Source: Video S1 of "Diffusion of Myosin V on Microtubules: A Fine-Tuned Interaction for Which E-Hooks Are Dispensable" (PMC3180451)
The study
The authors use single-molecule total internal reflection fluorescence (TIRF) microscopy with purified proteins to ask how myosin V, an actin-based motor, interacts with microtubules. They compare wildtype myosin V with versions whose surface loop 2 has altered charge, vary the salt concentration, and use normal microtubules or microtubules treated with subtilisin to remove the tubulin C-terminal tails.

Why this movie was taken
It belongs to the salt series and shows wildtype myosin V at raised ionic strength, 100 mM KCl (the lowest in the series is 25 mM). The protein is a truncated two-headed chicken myosin Va, labelled with a Cy3 antibody (bright particles). Microtubules of porcine brain tubulin, carrying Atto488, are attached to the flow-cell surface (dim filaments). There are no cells. Excitation was at 532 nm; the colours are false colours showing intensity. Single panel, 89 frames recorded at 5 frames per second (0.2 s apart, about 18 s in total); the file plays at three-fold speed. Scale bar 2 µm.

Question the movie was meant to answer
At this salt concentration, does wildtype myosin V associate with a microtubule, and if so, how does it behave there over time?

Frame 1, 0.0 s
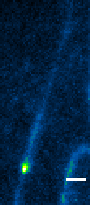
Myosin V is a two-headed motor that normally walks along actin, its heads alternately gripping the filament as they hydrolyse ATP. Here it is offered a track it is not built to step on: a microtubule fixed to glass, with no actin marked in the assay. Loop 2, a positively charged surface loop in each head, could be drawn to the acidic C-terminal tails that project from tubulin. Earlier single-molecule work found that myosin V can diffuse along microtubules, which would fit such a loose electrostatic tether. Salt ions screen these charges, so 100 mM KCl tests whether enough attraction survives to hold the motor.

At the start, one Cy3-labelled myosin V particle already lies on the long microtubule, far brighter than the faint tubulin lattice beneath it, while the curved neighbouring microtubule carries no comparably bright particle. The motor's signal stretches somewhat along the filament, perhaps because it moved during the exposure, though a second fluorophore nearby could look the same. Its position suggests association with the lattice, but a single frame cannot separate a diffusing motor from one held still, or from one stuck to the glass beside the track. Whether it stays, shifts along the filament or detaches will decide.

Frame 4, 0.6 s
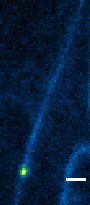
Myosin V keeps its hold on the microtubule at 100 mM KCl and begins to shift along it. The motor stays nearly in place for the first 0.4 s, then moves roughly 0.3 µm down the filament axis in the last 0.2 s, ending as a more compact spot. The lattice just below it hardly moves, so the motor is probably sliding along its track, which argues against its being stuck to the glass. A loose tether, perhaps loop 2 passing between tubulin tails, would allow such a step by thermal motion alone, but one short displacement cannot separate diffusion from directed movement; a reversal would help.

The microtubule itself is not rigidly held everywhere: its upper stretch sways sideways by about a micrometre, probably because that segment is poorly anchored and bends with thermal motion or flow. Its initial faintness may mean it lay higher in the evanescent field or blurred as it moved.

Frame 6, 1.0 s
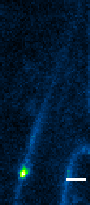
Myosin V makes its first reversal while staying bound to the microtubule. It slides nearly 0.3 µm further down the filament by 0.8 s, as fast as its previous move, then comes back up by about 0.15 µm by 1.0 s. A back-step like this is expected of thermal wandering on a loose tether and not of steady stepping or drift with flow, although it is little more than a pixel and one reversal is thin evidence. The motor's signal also broadens, with a shoulder on its upper side; it may be moving within the 0.2 s exposure, or a second labelled molecule may lie close by.

The microtubule's upper half goes from a crisp line to a haze and is almost lost by 1.0 s, while the lattice around the motor stays put. That free segment is probably fluctuating out of the shallow evanescent field or sweeping sideways during the exposure, not depolymerising, since its faint haze persists and it was similarly dim at the start.

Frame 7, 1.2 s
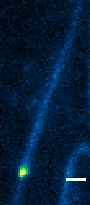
Myosin V continues back up the microtubule, still bound, by about another 0.1 µm. Together with the preceding frame it has now retraced nearly 0.25 µm, almost the whole of its last slide, so the reversal is a real return and not flicker. Flow or one-way stepping would not undo a slide in this way, so thermal diffusion gains support, though it rests on a single return. The motor's signal gathers into a rounder, more compact spot and the side shoulder fades, which suits one motor moving less during this exposure, although a second dye blinking or leaving is not excluded.

The microtubule's upper half, nearly lost at 1.0 s, is again a continuous line. Recovering several micrometres of filament in 0.2 s is far too fast for tubulin assembly, which in other in vitro work takes minutes over such lengths. The polymer must therefore have been intact throughout, with its loosely anchored part swinging back toward the glass or slowing its sideways sweep. The motor's hold through this flexing shows that the attachment survives movement elsewhere in its track.

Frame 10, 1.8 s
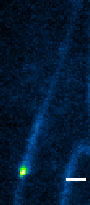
Myosin V is pausing: for the whole 0.6 s it stays bound to the same stretch of lattice, with a net shift of only about 0.05 µm. Small changes in its outline are no larger than the frame-to-frame flicker, so they do not count as steps. If the earlier moves of nearly 0.3 µm were typical, a freely diffusing motor would often have wandered several tenths of a micrometre in this time. The tether may therefore hold more tightly here, for example at a lattice irregularity, or the motor may also be touching the glass; but a random walk also has quiet spells this short, so no special state is needed yet. The motor's earlier slides argue against lasting glass contact, but not against such contact during this pause.

The microtubule's upper half fades, returns and fades again within the same 0.6 s. This repeated recovery supports bending of an intact, loosely anchored polymer rather than tubulin loss.

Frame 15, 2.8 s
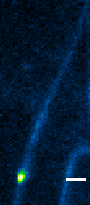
Myosin V breaks out of its pause and slides further down the same microtubule, still bound at 100 mM KCl. It holds its place until 2.4 s, apart from a brief spreading of its signal up the filament at 2.2 s, then moves about 0.2 µm by 2.6 s and about 0.4 µm more by 2.8 s. The nearby lattice barely shifts, so the motor is moving along its track. The pause was therefore reversible: whatever held it, a stickier lattice site, glass contact or simply chance, let go without losing the motor.

The last move, about 2 µm/s, far outpaces myosin 5a walking on actin, about 0.4 µm/s in other single-molecule work (PMC3777900), so ATP-driven stepping is unlikely. Thermal sliding on a loose electrostatic tether fits better, and the return near 1 s already argues against steady drift with flow, although the larger moves so far run the same way.

The microtubule's upper half again fades and returns, now about a micrometre to the side, as expected for a flexing, intact polymer.

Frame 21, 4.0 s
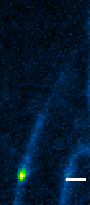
Myosin V settles at its new site, then reverses slowly while still bound to the microtubule at 100 mM KCl. It stays put until about 3.2 s, then creeps back up the filament by a little over 0.2 µm by 4.0 s, its signal also stretching that way. The return builds up over several frames while the nearby lattice stays still, and it is the second reversal after the one near 1 s. Steady flow would not push the motor backward twice, so diffusion gains support, though each return is only about two pixels.

Because the motor has now slowed at two separate sites, a single lattice defect cannot explain both pauses. The strength of its electrostatic hold may fluctuate, perhaps with how many loop 2-tubulin tail contacts form at once, but quiet spells of about a second also arise by chance in a random walk, and brief contact with the glass could recur.

The microtubule's upper half brightens, then dims again, consistent with continued flexing.

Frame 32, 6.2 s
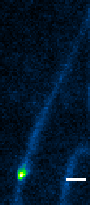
Myosin V reverses again along the microtubule while staying bound, the behaviour expected of a diffusing motor. After sitting still to 4.6 s it slides about 0.3 µm further down the filament within 0.2 s, recovers nearly 0.2 µm by 5.0 s, then creeps back towards its starting site, ending almost where it was at 4.0 s. Neither the lattice beside the motor nor the neighbouring microtubule shifts with it. Steady flow or one-way stepping would not keep bringing the motor back, so thermal sliding on a loose electrostatic tether is the better explanation.

The motor still covers little ground in 2.2 s. Chance alone could do this in a random walk, though it may also alternate between looser and tighter contact as loop 2 makes and breaks bonds with tubulin tails, or a weakly sticky site may draw it back.

The microtubule's upper half is a continuous line from 4.4 to 4.8 s but is nearly lost at 5.0 and 5.6 s, returning within 0.2-0.4 s each time. Its flexing therefore continues. The motor slides to 4.8 s while that half is clear and holds still through the loss at 5.6 s, so bending has no obvious link to its movement.

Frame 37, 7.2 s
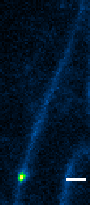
Myosin V slides back and forth on the microtubule at 100 mM KCl without letting go, reversing within a fraction of a second. It moves roughly 0.3 µm down the filament by 6.4 s, edges slightly further by 6.6 s, then returns about 0.2 µm by 6.8 s. After a small downward shift by 7.0 s it holds still. Another quick reversal strengthens the case for thermal diffusion over stepping or flow, although each move is only one to three pixels.

The motor dims at 6.4-6.6 s and partly brightens again by 6.8 s, so permanent bleaching of a dye cannot explain the whole dip. Its total signal falls, not just its sharpness, so dye blinking or a brief move away from the glass explains the dip better than blurring by movement. Its net shift stays small, so it still explores only a short stretch of lattice, perhaps held by contacts that keep re-forming.

The microtubule's upper end fades from 6.6 s and returns at 7.2 s, displaced sideways, so its flexing goes on.

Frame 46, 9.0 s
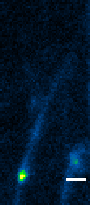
Myosin V diffuses back and forth again after a short rest, still bound at 100 mM KCl. It keeps within about 0.1 µm of one place until 8.0 s, then moves nearly 0.2 µm up the filament by 8.2 s, about 0.35 µm down by 8.6 s and nearly 0.3 µm back up by 9.0 s. Its signal stretches along the filament in that last frame, as expected if it was moving during the exposure. Repeated turns within half a second fit thermal sliding on a loose tether, with no need for stepping or flow.

A second fluorescent particle, probably another myosin V, appears beside the neighbouring curved microtubule at 9.0 s, where none was visible at 8.8 s. It is spread over several pixels, yet its summed signal is about that of the first motor, so it is probably moving fast rather than lacking dye. Its centre lies about 0.3 µm off the lattice, on the inner side of the curve. It may be landing, or a molecule in solution passing close to the glass; one frame cannot tell.

The long microtubule's upper half fades, recovers by 7.8 s, then dims again, so its flexing continues.

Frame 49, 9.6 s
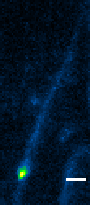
The second particle, probably another myosin V, passes the curved microtubule without clearly settling on it. At 9.2 s it is a faint glow along the curve, centred on the outer side; at 9.4 s a brighter but still broad spot lies inside the curve again, about half a micrometre from the lattice; and by 9.6 s it is gone. The first motor, by contrast, stays within about 0.05 µm of its filament's axis and looks about half as wide. A molecule wandering through the solution near the glass therefore fits best, with brief touches of the lattice possible. Its loss needs no unbinding, and bleaching or blinking is not excluded. A faint patch about 3 µm away at 9.6 s could be the same molecule, but cannot be identified.

The first motor stays bound and drifts a little over 0.2 µm further up its filament. The contrast shows what lattice binding adds at 100 mM KCl: it confines a motor to one line for seconds, where an unbound molecule is gone in a few frames.

The long microtubule's upper half recovers by 9.2 s, then dims slightly, still flexing.

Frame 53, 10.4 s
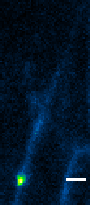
Myosin V turns round and makes its longest slide so far, still bound to the microtubule at 100 mM KCl. After edging up by about 0.1 µm at 9.8 s, the motor moves about 0.8 µm down the filament by 10.4 s, roughly 0.4 µm at first and then 0.2 µm per frame, with the lattice beside it nearly still. Three same-way moves in a row are common in a random walk, and the average of about 1.4 µm/s again exceeds usual walking speed on actin, so thermal sliding still fits. The slide carries the motor onto lattice it had not visited before, so any sticky region can be escaped without detachment.

A faint patch between the filaments at 10.0 s and a haze on the curved microtubule at 10.2 s are each gone by the next frame, probably free molecules passing or touching the lattice briefly.

The long microtubule's upper half keeps fading and returning as it flexes.

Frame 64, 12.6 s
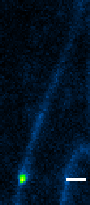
Myosin V makes its widest back-and-forth excursion so far, still bound to the microtubule at 100 mM KCl. It slides nearly 0.4 µm further down the filament by 11.0 s, returns about 0.75 µm by 11.6 s, holds until 11.8 s, drops about 0.45 µm by 12.2 s, then recovers nearly 0.3 µm by 12.6 s. These moves add up to almost 2 µm but leave the motor only about 0.2 µm from its 10.4 s position. Such reversals, larger than the earlier ones, make flow or one-way stepping a poor explanation for the preceding long slide too. From these displacements, a one-dimensional diffusion coefficient would be roughly 0.1 µm²/s. The motor probably moves as weak electrostatic contacts swap between neighbouring tubulin tails, always keeping at least one.

A faint spur beside the middle of the long microtubule recurs, clearest at 10.4 and 12.2 s. It is perhaps a loosely attached tubulin fragment rather than a passing motor. The upper half stays continuous for longer, dimming again at 11.8 s.

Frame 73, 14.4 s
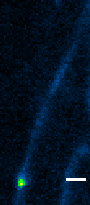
Myosin V again alternates between holding and sliding, still bound after 14 s at 100 mM KCl. From 12.6 to 13.8 s the motor shifts only about a pixel down the filament, then moves 0.3-0.4 µm further by 14.0 s and is in almost the same place at 14.4 s. With the earlier estimate of 0.1 µm²/s, a freely diffusing motor would typically wander about 0.5 µm in 1.2 s and 0.2 µm in one 0.2 s frame. Here it covers less during the hold and more in the slide. That single coefficient may therefore average a tight and a looser state, perhaps set by how many loop 2-tubulin tail contacts form at once, although so few moves could differ this much by chance.

The upper half of the microtubule continues to fade and return. The haze reaches closer to the motor at 13.6-13.8 s, just before the slide, so local flexing may have helped loosen it, but one coincidence is weak evidence. No new particle settles on the curved microtubule.

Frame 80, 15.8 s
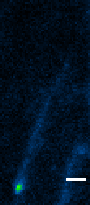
Myosin V drifts about 0.5 µm further down the microtubule, still bound after nearly 16 s at 100 mM KCl, with two short slides on either side of a hold. It moves about 0.3 µm by 14.6 s, stays within roughly a pixel of one place until 15.6 s, then moves about 0.3 µm more by 15.8 s. The motor has now gone about 1 µm since 12.6 s without a clear return. Free diffusion at the earlier 0.1 µm²/s would typically give about 0.8 µm in that time, so this one-way run needs no stepping or flow. The second-long hold could mean a tighter state, perhaps with more loop 2-tubulin tail contacts, but holds this long also turn up by chance in plain diffusion.

The motor's total signal is now about a third lower than in the first seconds, a gradual loss that bleaching of some of its dyes would explain, so it probably carries more than one.

The microtubule's upper half dims as each slide occurs, recovering at 15.4-15.6 s. However, the motor also holds still while that half is dim at 14.8 and 15.2 s, so the suggestion that flexing loosens the motor gains little support.

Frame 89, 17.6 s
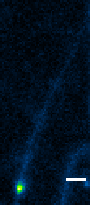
Myosin V keeps moving back and forth near the lower part of the microtubule, still bound after 17.6 s at 100 mM KCl. The motor moves about 0.2 µm back up the filament by 16.6 s, slides roughly 0.35 µm down by 17.2 s, then returns about 0.2 µm by 17.4 s, ending almost where it was at 15.8 s. Its moves are only slightly smaller than usual for this motor, so the small net shift comes from reversals and needs no tighter hold. They also weigh against the preceding downward run being directed.

The motor's total signal rises by about 30% at 16.6 s and stays up. Less blurring would sharpen the spot without adding light, so a dye has probably recovered from a dark state or the motor lies nearer the glass. The microtubule's upper half recovers and fades again without matching the motor's moves. A compact spot about 2 µm from the curved microtubule appears at 17.4 s and is in the same place at 17.6 s, so it is probably a molecule that has just settled on the glass.

Raised salt thus leaves this motor mobile but attached; whether loop 2 and tubulin tails hold it needs the charge variants and subtilisin test.

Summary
Myosin V, an actin motor, holds a microtubule here without evident stepping. It probably slides thermally while weak electrostatic contacts, perhaps between loop 2 and the tubulin tails, break and re-form. Salt ions should weaken such contacts, yet one motor stays bound from 0.0 to 17.6 s at 100 mM KCl. It slides about 0.65 µm by 0.8 s, returns nearly 0.25 µm by 1.2 s, pauses until 2.4 s, then slides again. Reversals recur throughout, at 3.2-4.2, 4.8-5.0, 6.6-6.8 and 8.0-9.8 s. It then slides about 0.8 µm by 10.4 s, makes its widest swings until 12.6 s, and drifts about 1 µm further by 15.8 s before wandering locally. It ends about 2 µm from its start, dimmer than it began. A second particle, probably a free myosin V, passes the curved microtubule from 9.0 to 9.4 s without clearly settling on it. The long microtubule's upper half fades and returns within fractions of a second, so an intact, loosely anchored polymer is flexing, with no link to the motor's movement.

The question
Yes: wildtype myosin V associates with a microtubule at 100 mM KCl, and one motor stays on it throughout while moving back and forth. The frames at 0.0, 7.2, 10.4 and 17.6 s show attachment and changing position; reversals at 0.8-1.2, 6.4-6.8 and 11.0-12.6 s favour diffusion over stepping. The motor moves about 0.15 µm per frame along the filament but scatters only about 0.05 µm across it, and a particle stuck to the glass in a companion movie (subtilisin-treated microtubules, 25 mM KCl) jitters by only about 0.02 µm. The movie answers clearly for binding and mobility, but only partly for mechanism. The steps give a diffusion coefficient of roughly 0.06-0.1 µm²/s, and a net displacement of about 2 µm is within its expected range, but one track cannot exclude a weak bias. Typical dwell time, the effect of salt and the role of loop 2 need many motors and the other conditions.

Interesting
1. The motor seems to alternate between holds (about 1.2-2.4 and 14.6-15.6 s) and faster slides, which could reflect changing numbers of contacts or passing glass contact. Confidence is low: a plain random walk with one diffusion coefficient often contains holds this long, and the step sizes show no excess of large jumps. Faster imaging, many tracks and subtilisin-treated microtubules would test this.

2. The motor finishes about 2 µm toward one end, and several slides run that way. Chance is the likeliest cause, since moves in the two directions are almost equally frequent; weak flow or a bias set by lattice polarity is possible. Confidence in any bias is low. Polarity-marked microtubules, reversed flow and different nucleotides would separate these.

3. The bound motor loses about a third of its signal by 16.4 s, then regains part of it at once. It may carry several dyes that bleach and blink, or be a small cluster, and several motors acting together could explain its long stay. Confidence is low, as height above the glass also changes brightness. Counting bleaching steps, measuring dwell times and comparing single-headed myosin V would help.

